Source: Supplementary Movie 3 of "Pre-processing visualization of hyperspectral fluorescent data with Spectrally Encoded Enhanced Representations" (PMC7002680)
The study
The authors present SEER, which gives each pixel a pseudo-colour according to the shape of its emission spectrum (its position on a phasor plot), and test it on multispectral fluorescence images of zebrafish and mouse tissue.

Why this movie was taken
It is a photobleaching experiment on a zebrafish embryo with three labels: Gt(cltca-citrine) for clathrin, Tg(fli1:mKO2) for pan-endothelial cells, and a membrane Tomato (written ubiq:lynTomato in the frames, ubiq:memTdTomato in the file description). Images are maximum intensity projections. The opening section is labelled "Bleaching - True Color". The description also lists a SEER angular map in center of mass mode, shown as an RGB mask (spectral colour only) and as an alpha colour view (also accounting for intensity); their layout and order are not known here. SEER colours are pseudo-colours, so they need not match True Color. Scale bar 10 µm; a clock is printed at lower right, but the frame interval is not stated. The last frame is almost black with two blue rectangles, unexplained.

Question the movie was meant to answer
How do the brightness and displayed colour of the signals behave over the bleaching experiment in each rendering?

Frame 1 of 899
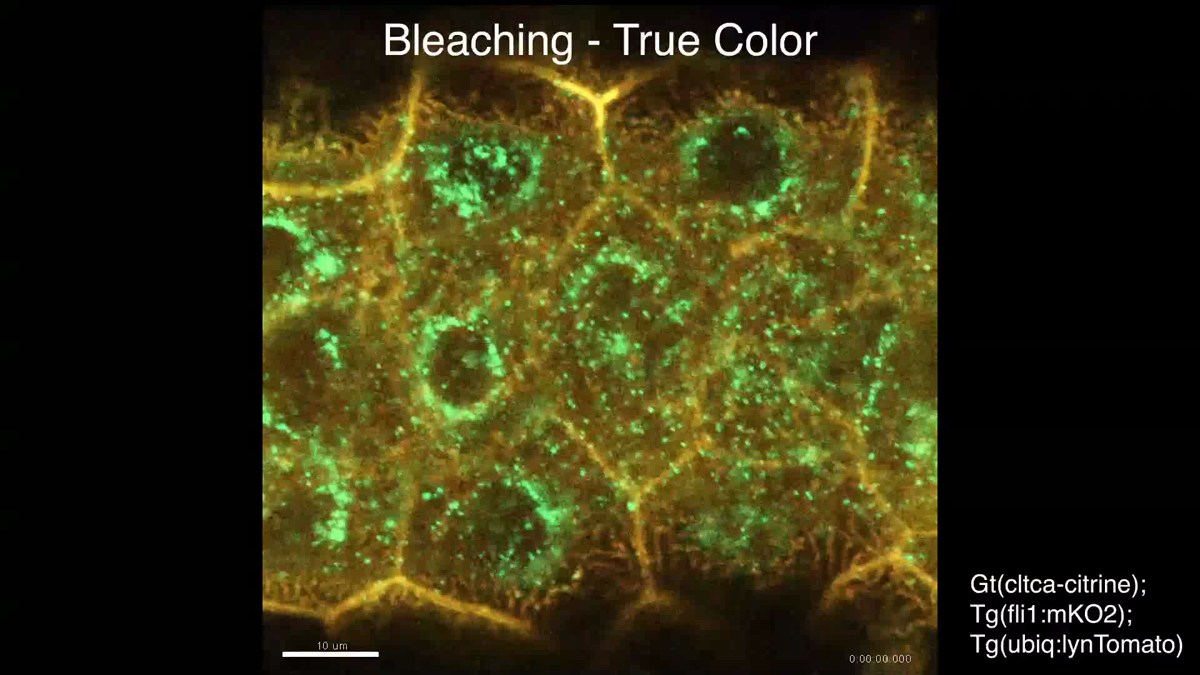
This looks like a sheet of epithelium in a living zebrafish embryo, probably the outer skin layer, because closely packed polygonal cells about 20-25 µm across meet at three-way junctions. Clathrin heavy chain, tagged with citrine, builds the coats that bud vesicles from the plasma membrane and from the trans-Golgi network and endosomes. Here it concentrates in puncta and clumps around dark, roughly 9 µm nuclei, which probably reflects Golgi and endosomal pools, while scattered puncta through the cytoplasm and cell surface may be coated pits or carriers. Lyn-anchored Tomato lines the membrane, brightest where neighbouring cells abut, and it also appears to label a fringe of fine projections at the sheet's edges, possibly microridges. No vessel is evident, so I cannot assign any structure to the endothelial mKO2, whose emission overlaps Tomato's.

Repeated excitation will now destroy fluorophores. If citrine, mKO2 and Tomato bleach at different rates, each pixel's spectrum will change as well as dim, even where the proteins stay in place. Vesicle traffic could also move signal, but it should redistribute puncta rather than fade the whole sheet. At clock zero, clathrin and membrane signals are both strong and clearly separable, giving the baseline before any measurable loss.

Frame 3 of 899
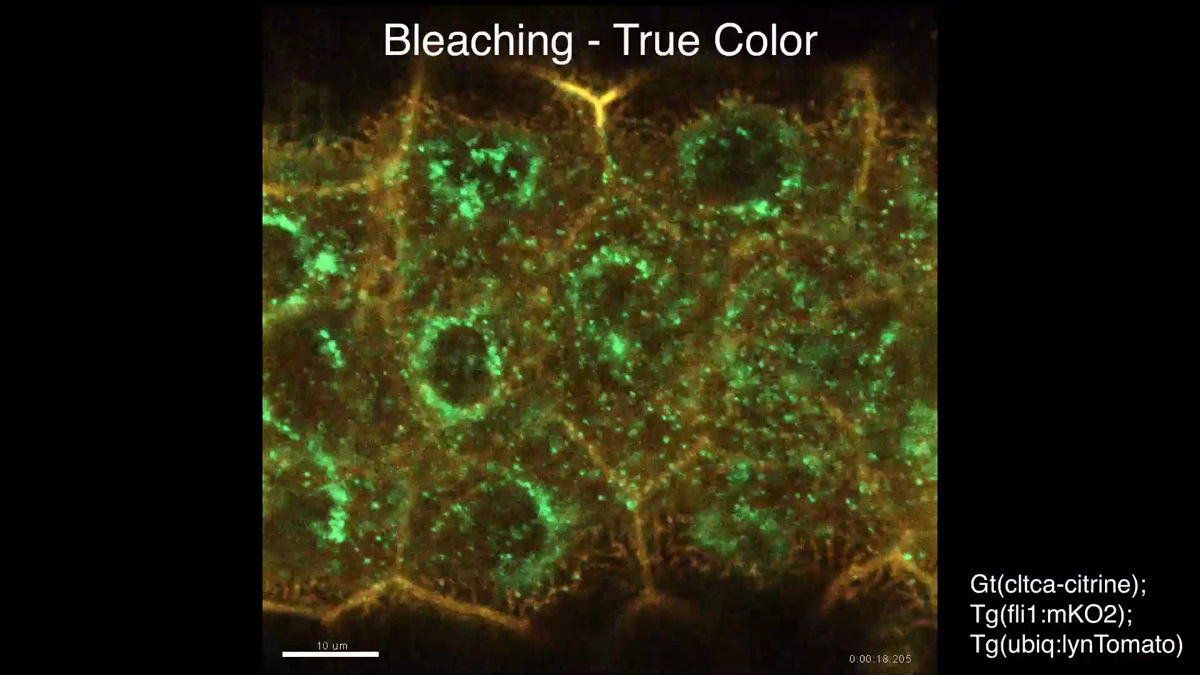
Within the first 18 s of clock time, the membrane label loses fluorescence faster than clathrin-citrine. Cell borders and the diffuse signal between them dim over most of the sheet, while clathrin around the nuclei stays nearly as bright and now stands out more sharply. Because the borders keep their positions and the cells their shapes, bleaching of Tomato is the likeliest cause; clearing lyn-Tomato from so much membrane this quickly by endocytosis is implausible. The loss is uneven, though: one three-way junction at the sheet's upper edge stays bright while neighbouring borders fade, so a small shift in depth or uneven light exposure may contribute.

Clathrin is also moving. The clumps over one upper nucleus have regrouped and many small puncta no longer match their earlier positions, whereas the ring around the central nucleus persists. That fits mobile endosomes and carriers around a more stable perinuclear pool, probably Golgi, although the interval is too long to track individual puncta.

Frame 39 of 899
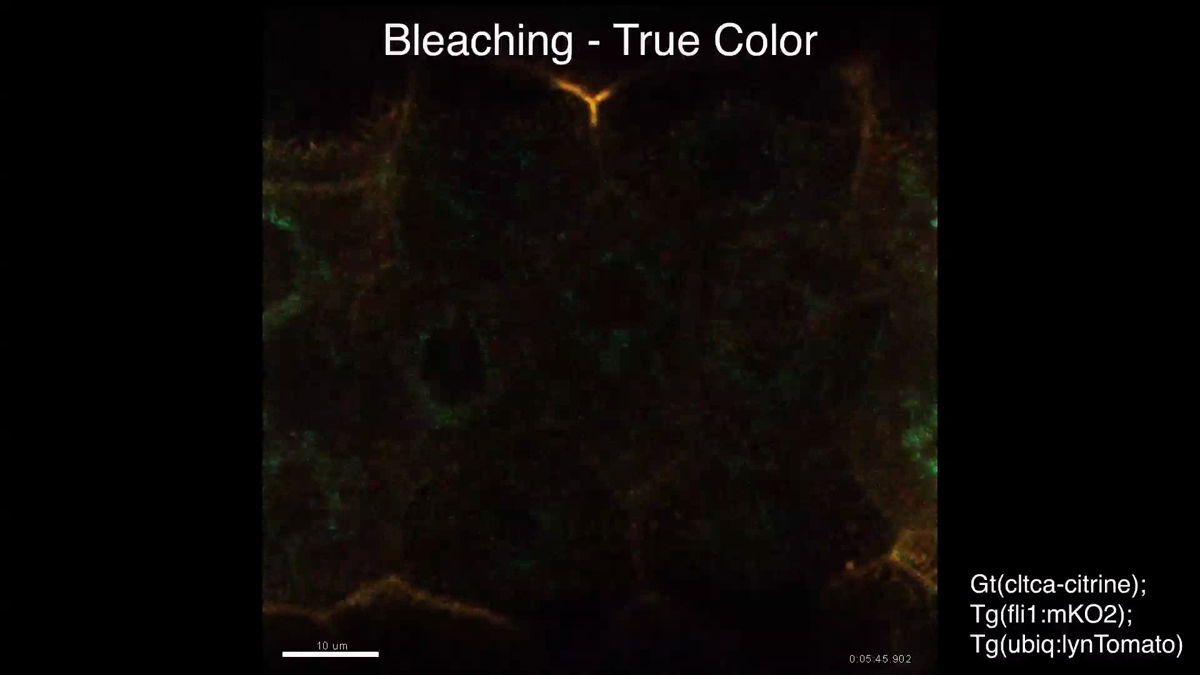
Repeated excitation has now bleached most of the fluorophores, while the tissue keeps its architecture: after nearly six minutes the surviving borders sit within about 1 µm of their original places. Around the most isolated perinuclear ring, clathrin-citrine keeps a larger share of its starting signal than Tomato for roughly three to four minutes: just under half against about a quarter at two minutes. By nearly six minutes the order has reversed, with under a tenth of citrine left against roughly a seventh of the Tomato-like signal, so citrine has no lasting advantage. Small cytoplasmic puncta drop out first, and the perinuclear pools last longer, probably because they started with more clathrin. Tomato at some junctions is now the brightest signal.

The survivors sit near the field's margins: clathrin in the left and right cells, Tomato at the upper junction and lower borders. In other cells, coat clathrin exchanges with the cytosol within seconds (half-times of about 4-9 s at the plasma membrane of cultured human cells, PMC6279376), so cells extending beyond the scanned area may supply unbleached molecules, as could Lyn-Tomato diffusing along membrane. Lower light dose or greater depth could explain the same pattern. Puncta are now too faint to tell whether trafficking continues.

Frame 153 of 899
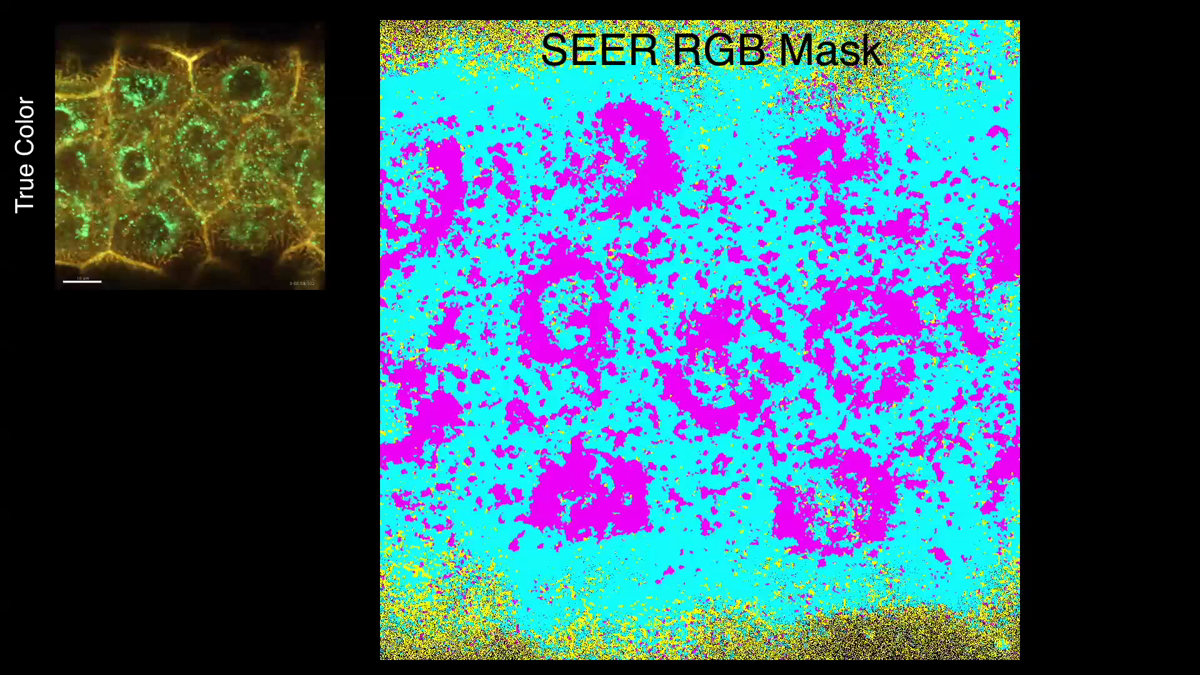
Continued excitation nearly extinguishes the sheet by 20 min. Central perinuclear clathrin is almost gone by 8.5 min, marginal clathrin lingers past 11.5 min, and Tomato at the upper three-way junction fades slowest. With no visible refilling of central cells, any resupply is too slow to outpace bleaching; this cannot separate exchange from lower dose at the margins.

The return of bright cells is a replay from an early, largely unbleached state, not recovery. Ignoring intensity, the SEER mask sorts the sheet mainly into two spectral classes. One follows clathrin-citrine in perinuclear rings and scattered puncta; the other fills borders and intervening cell surface alike, as expected if Lyn-Tomato coats the whole membrane and merely piles up at contacts. The sheet's dim fringes and some nuclear interiors scatter into a third, speckled class, probably noise or background rather than mKO2, since no vessel-like domain appears. The mask appears inverted top to bottom relative to True Color, so the altered arrangement is not cell movement.

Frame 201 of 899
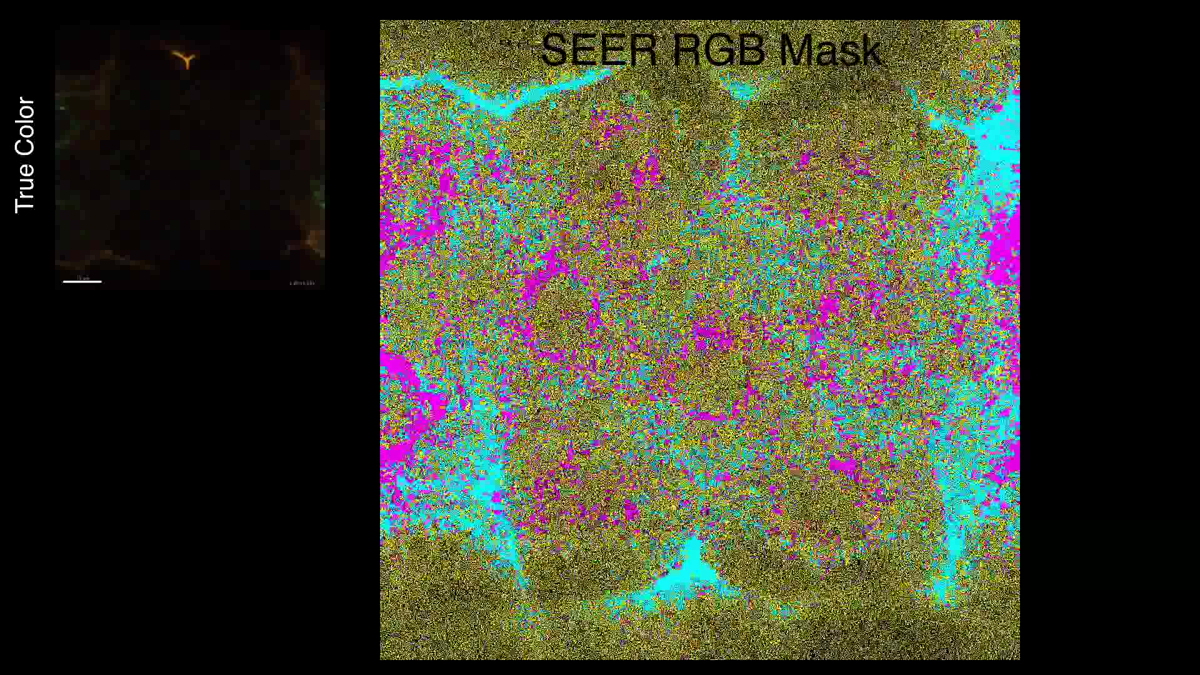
Photobleaching now shifts the balance between the two labels before erasing both. Early on, pixels around the nuclei and across the cell surface switch from the membrane class to the clathrin class, so the clathrin domains swell. This most likely means that Lyn-Tomato is lost faster there than citrine, supporting the 18 s note, rather than that clathrin spreads. Nuclear interiors and the sheet's fringes then drop into the speckled class, leaving perinuclear clathrin as clear rings before these break up in the central cells.

By the end, clathrin survives mainly in cells at the lateral margins, and Tomato at marginal borders and junctions. The long-lived three-way junction lies at opposite edges of the two views, confirming the inversion. Survivors keep their class, while exhausted pixels become speckle. This strengthens the noise or background reading of that class; no coherent mKO2 domain emerges. The persistent ring and border positions suggest the cells' architecture remains while the fluorophores fail.

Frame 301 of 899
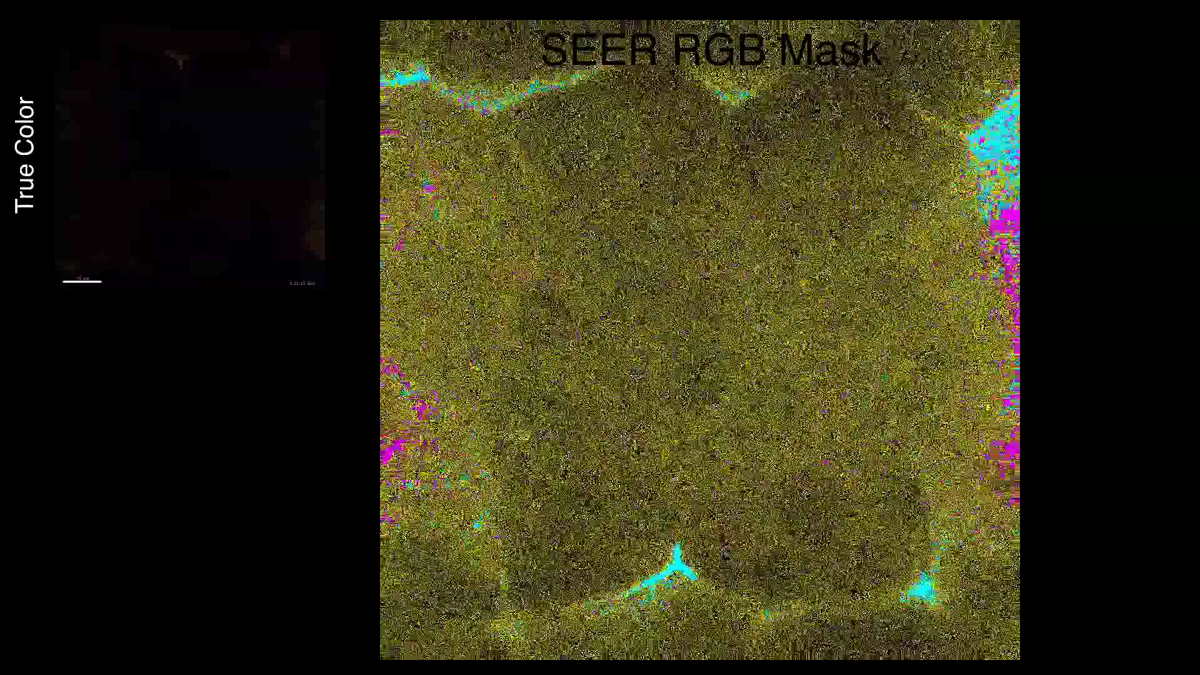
Bleaching now exhausts the central cells, whose last perinuclear clathrin rings break up early in the interval and are gone by its middle. After that fast phase, the remaining signal retreats slowly. Clathrin-citrine in the left-hand cells shrinks to flecks around one former ring and persists best against the right edge. Lyn-Tomato withdraws from cell surfaces and lateral borders to the densest contacts: the Y-shaped three-way junction, a lower-corner junction, and a patch at the right. The junction narrows because its weaker flanks fall into noise, not because membrane retracts.

The retreat is interrupted once. Near the middle, at about 14.5 min, Tomato suddenly strengthens at several outlying contacts together, including one that had dropped out of its class, while the central cells keep fading; the gain is then lost gradually. Bleaching cannot do this, and a simultaneous step points to a small change of depth rather than resupply.

The exhausted speckle is darker across the central cells, and that region ends partly along their lateral borders. This mildly favours the reservoir idea: cells reaching beyond the scanned field can draw on unbleached protein, whereas enclosed cells cannot. Lower dose or different depth remains possible. With so little signal, vesicle traffic and cell health can no longer be judged.

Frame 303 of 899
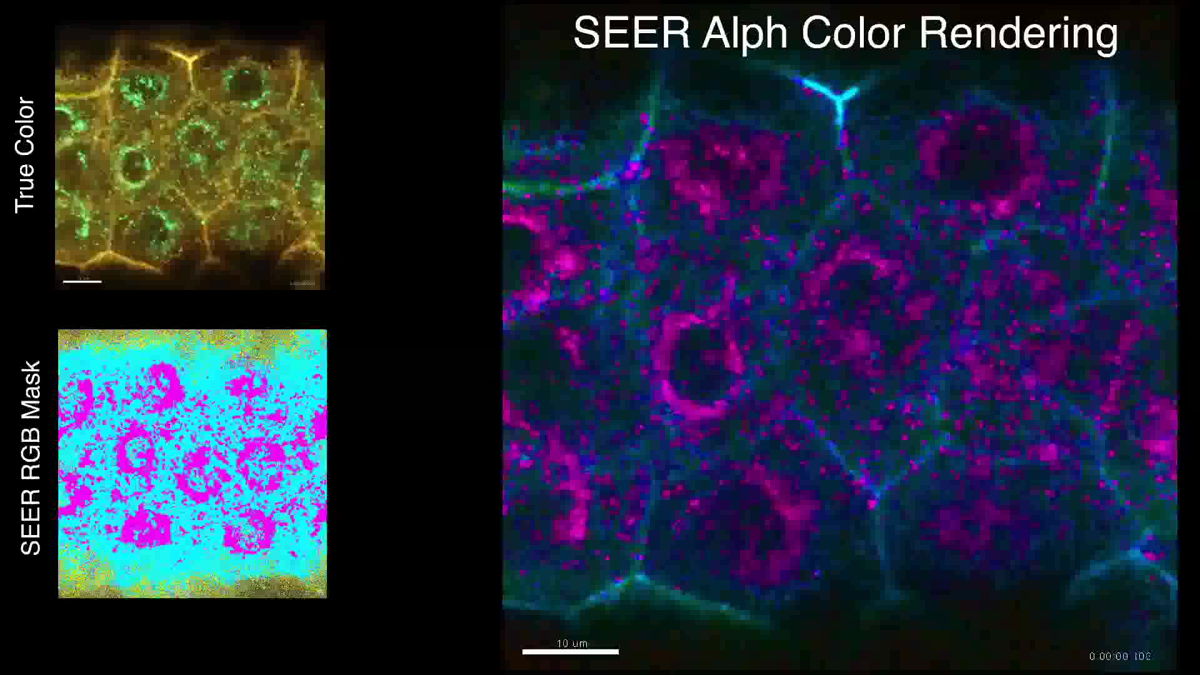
The sheet is back at its largely unbleached state because the experiment is being replayed from clock zero, so the bright cells show no recovery of fluorescence or new protein synthesis.

Weighting spectral class by intensity shows where each protein is concentrated. Clathrin-citrine is strongest in perinuclear rings and clumps, with many puncta through the cytoplasm, consistent with a Golgi and endosomal pool plus smaller coated structures. Lyn-Tomato, which filled most of the cell surface in the mask, now stands out at contacts, where two abutting membranes add their signal, and most of all at the upper three-way junction. Intermediate hues where puncta meet borders, notably along the upper left border, probably come from both labels sharing pixels, since projection stacks them through depth.

The fringes and nuclear interiors are now nearly dark, supporting the reading of the speckled class as weak signal or background. This view matches True Color's orientation, and still no vessel-like mKO2 domain appears.

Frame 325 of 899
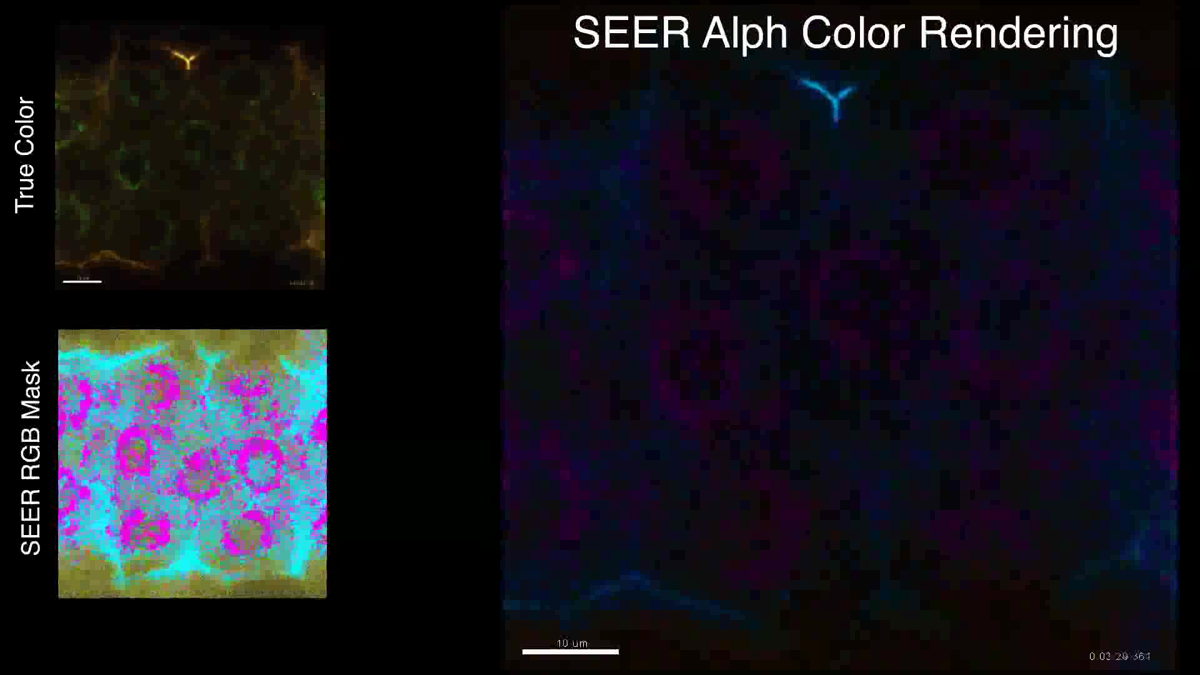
Bleaching removes most of both labels' fluorescence within about 3.5 min, with the steepest drop before the first minute. Small clathrin puncta fade out of view by roughly 1.8 min, leaving faint perinuclear rings in place, so the larger Golgi and endosomal pools probably just have more citrine to lose. Surface between the rings turns from Tomato-dominated toward clathrin-like hues as it dims, and the mask's clathrin class expands early. Both support faster relative loss of Tomato there. Nuclear interiors then join the speckled class as their weak signal runs out.

Lyn-Tomato at the upper three-way junction also bleaches, but more slowly: its core loses roughly a third of its displayed brightness, against about 70% at an interior junction in the lower half. The core starts at the display's ceiling, so its true early loss is probably larger, and the area around it loses about half. Extra membrane where cells meet therefore cannot alone explain survival, as my earlier emphasis on the densest contacts implied. Position at the sheet's edge matters too, through lower dose, different depth or resupply from unscanned membrane. Cell outlines stay put to within about half a micrometre, with no visible retraction.

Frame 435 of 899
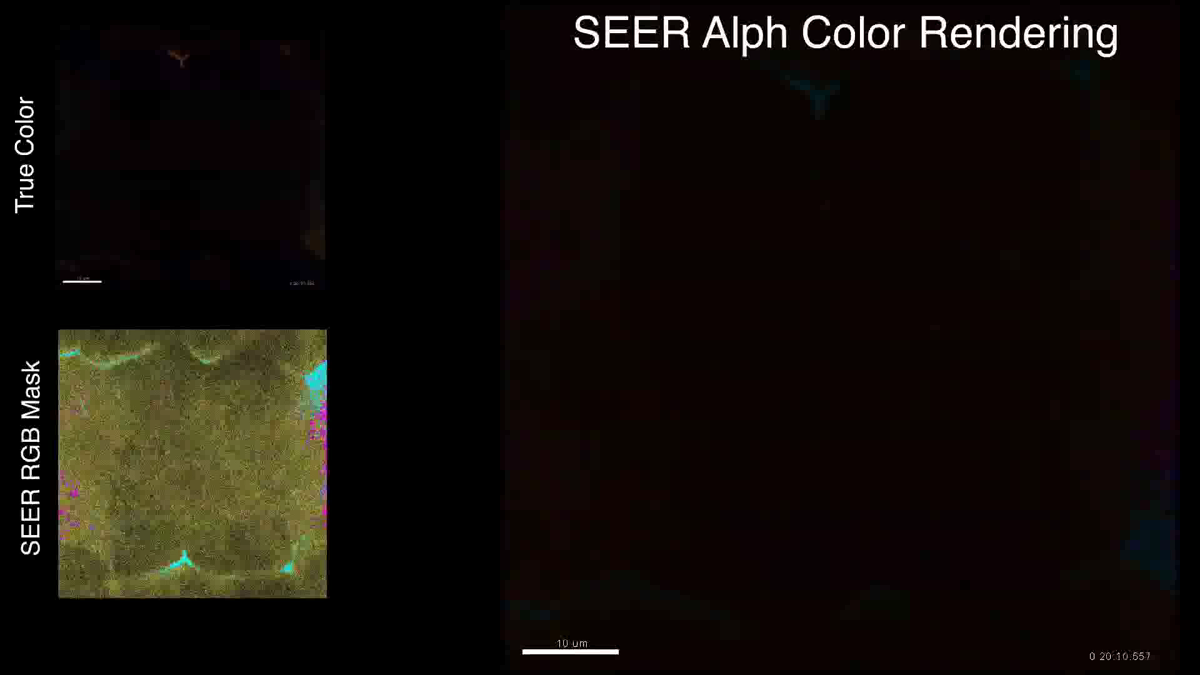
Bleaching now exhausts the enclosed central cells, then slowly wears down the laterally placed survivors. Perinuclear clathrin-citrine fails first in the upper and lower rows of central cells. Middle-row rings still hold together at 6 min and are mostly flecks by 9 min, though a thin arc of one is still identifiable near 11.5 min. The rows nearer the sheet's upper and lower edges gain no protection, while cells cut by the scan's lateral borders keep clathrin for 17-20 min. That fits resupply from unscanned cytoplasm, although lower dose or different depth at those borders remains possible.

Lyn-Tomato at the upper three-way junction keeps fading, most of it by about 11 min. By 20 min it is about as faint as the right-hand patch.

Surviving junctions drift in the same direction by up to about 1.5-2 µm, away from the right-hand border: probably slow tissue or sample drift, without visible contact remodelling. Less-exposed tissue may therefore have entered the field at the right, which could help clathrin and Tomato last there; it cannot explain the left-hand survivors. Near 14.5 min, Tomato briefly recovers some area at several outlying contacts together while the centre does not, which suggests a small depth change. Pixels that still carry label keep their class in the mask despite near-black intensity.

